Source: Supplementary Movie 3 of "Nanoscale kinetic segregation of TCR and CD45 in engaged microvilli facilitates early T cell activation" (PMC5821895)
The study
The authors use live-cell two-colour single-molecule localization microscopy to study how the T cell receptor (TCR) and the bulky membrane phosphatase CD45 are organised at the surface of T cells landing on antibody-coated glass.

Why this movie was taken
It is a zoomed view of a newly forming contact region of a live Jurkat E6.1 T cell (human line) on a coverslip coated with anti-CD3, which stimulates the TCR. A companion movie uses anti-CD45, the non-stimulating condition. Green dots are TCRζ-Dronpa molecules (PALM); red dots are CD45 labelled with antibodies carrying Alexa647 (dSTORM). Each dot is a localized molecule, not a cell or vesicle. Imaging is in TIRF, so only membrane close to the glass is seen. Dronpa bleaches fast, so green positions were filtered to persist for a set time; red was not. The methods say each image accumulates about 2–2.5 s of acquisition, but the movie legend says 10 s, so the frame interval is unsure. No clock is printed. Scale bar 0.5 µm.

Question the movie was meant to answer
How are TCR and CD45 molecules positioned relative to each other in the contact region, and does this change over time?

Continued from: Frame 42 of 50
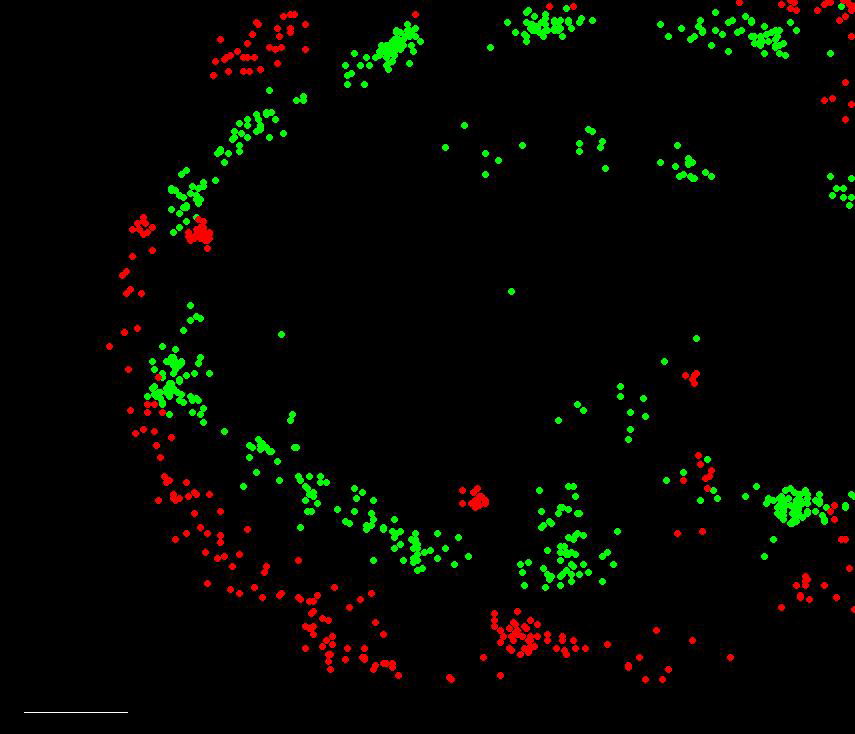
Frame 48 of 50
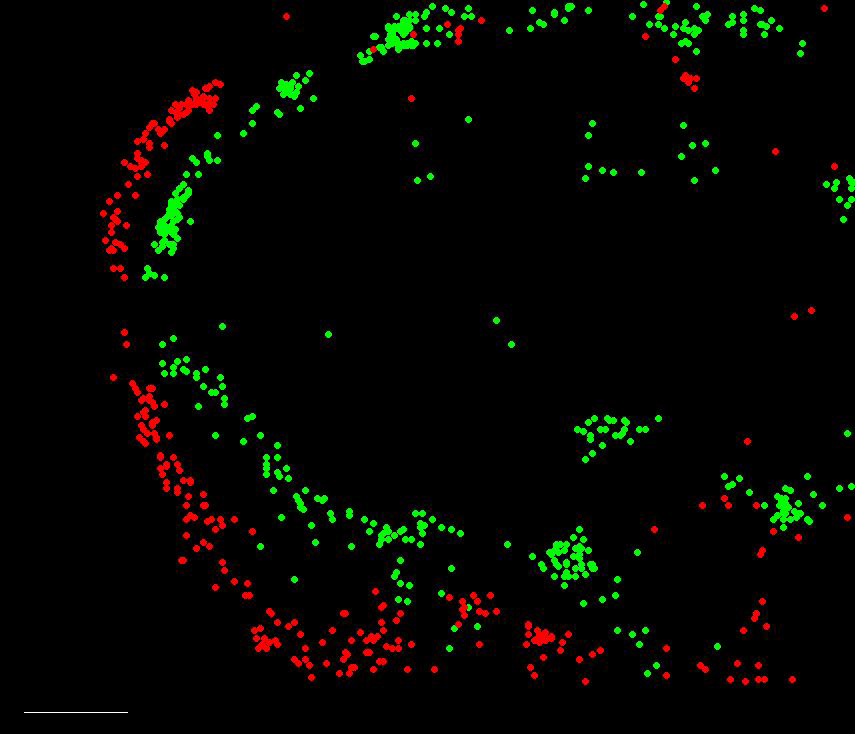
The contact has rebuilt the left double band, with TCRs inside and CD45 about 0.3 µm farther out. CD45 re-formed the rim within a frame, broke up, then became dense again, while TCRs largely held the inner arc. CD45's arrangement therefore recovers repeatedly, as expected if close contact keeps biasing it outward.

TCRs at the upper left condensed over several frames into a persistent patch. A small CD45 cluster came and went a few hundred nanometres inside it, without dispersing the receptors. The left TCR patch instead dispersed and re-formed twice, and has now loosened again, so local recapture by anti-CD3 is probably reversible. Even the mature lower right patch has now thinned, with little CD45 inside, so release, membrane lifting or bleaching could explain it better than CD45 invasion.

Along the lower border, a few TCRs entered the CD45 zone but remain sparse and mixed. TCR arrival there has not yet led to a segregated patch.

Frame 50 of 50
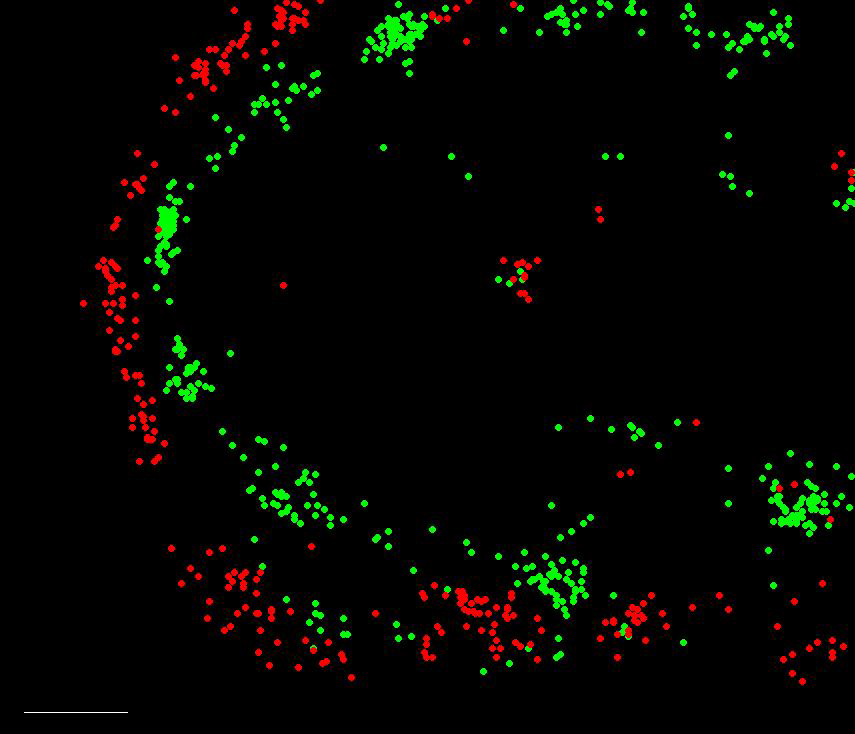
The contact ends the movie still sorting TCR inside and CD45 outside on its left, after one more breach and repair. At the lower left, CD45 pushed inward as a compact cluster against a loosened TCR strand. One frame later that cluster was gone, and the TCRs had gathered into a CD45-free patch, with CD45 about 0.45 µm farther out. Anti-CD3 capture with renewed close contact would explain this, though diffusion and membrane undulation could contribute.

The left TCR patch also re-formed as CD45 extended along its outer side. The mature lower right patch refilled despite a few CD45 molecules inside, so its earlier thinning was not simply permanent bleaching. The older inner strand, however, has thinned.

Separation remains incomplete: about a quarter of CD45 lies within 0.1 µm of a TCR. Both proteins mix along the lower border, where a wider view shows CD45 continuing beyond this field, and a small CD45 group with a few TCRs appeared in the otherwise sparse centre. Overall, segregation arose early, weakened in mid-movie when CD45 came back against the left arc, and then recovered, so it is a dynamic bias. Whether it triggers signalling is not shown here.

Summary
TCRs are probably held by anti-CD3 where membrane lies close to the glass, while tall CD45 is disfavoured there; keeping this phosphatase away can favour ITAM phosphorylation. The 50 frames span roughly 100–125 s (methods) or 500 s (legend).

At frame 2, TCRs already formed several patches, one nearly CD45-free and others mixed. By frame 6 CD45 had left most of the centre for a broken outer ring. The contact then outgrew the field on the right, where a wider view of the cell shows it joining a neighbouring contact, and new TCR patches appeared in that zone by frame 16, some after mixing with CD45. On the left, the CD45 rim thinned and drew in until, from about frames 22 to 33, CD45 lay on the TCR arc or, at the end, inside it. The rim returned in one frame, at frame 34, probably with membrane spreading or touching down again. By frame 39 TCRs formed an inner band with CD45 about 0.3 µm outside, an order that broke locally and recovered through frame 50. Individual patches dispersed and re-formed, so the overall order outlasted its parts.

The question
The movie answers this partly. TCR and CD45 mostly occupy separate, neighbouring zones, with TCR inside and CD45 outside. This changes with time: about 24% of CD45 lay within 0.1 µm of a TCR at frame 2, 4–11% between frames 3 and 12, 22–43% between frames 24 and 33, and mostly 10–25% afterwards. Separation is never complete; both proteins still mix along the lower border at frame 50.

The companion anti-CD45 movie limits the explanation. There too CD45 moves to a rim, with a gap of about 0.2 µm to the TCRs, so neither anti-CD3 nor TCR stimulation is needed for CD45 to sit outside. What differs is the TCR pattern: receptors stay scattered through the middle on anti-CD45, but form patches along a peripheral arc on anti-CD3. Anti-CD45 may itself hold CD45 at the spreading edge, so the two rims could have different causes. TCR persistence was filtered, CD45 was not, and blinking can mimic clusters. Each condition is one zoomed contact, and signalling is not measured. In other work, long, high-affinity anti-CD3 ligands triggered Jurkat cells with much less CD45 segregation (PMC5900011), so the geometry alone does not report activation.

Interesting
First, the TCR arc widened: patches along its upper and lower borders lie roughly 0.6 µm farther out at frame 50 than at the start. Capture at a spreading edge may outweigh the inward TCR transport seen in Jurkat cells on mobile bilayers (PMC12936205). I am fairly sure of the widening, but not whether the same molecules moved; one early patch faded while another formed 0.6 µm outside it. Tracking with a stable TCR label, with and without actin inhibitors, would test this.

Second, CD45 formed compact clusters away from dense TCR patches (frames 16 and 33). Membrane folds or confinement could cause this, but so could blinking or antibody cross-linking; confidence is low. Monovalent Fab labels and DNA-PAINT would help.

Third, the gap between the bands holds little of either protein, on both coatings, and on anti-CD3 the centre is sparse too. Models of kinetic segregation produce such a depletion zone, wider when the membrane is stiffer (PMC11543436), but lifted membrane would also look empty. The depletion is clear; its cause is uncertain. A membrane dye with variable-angle TIRF could map the membrane's height.

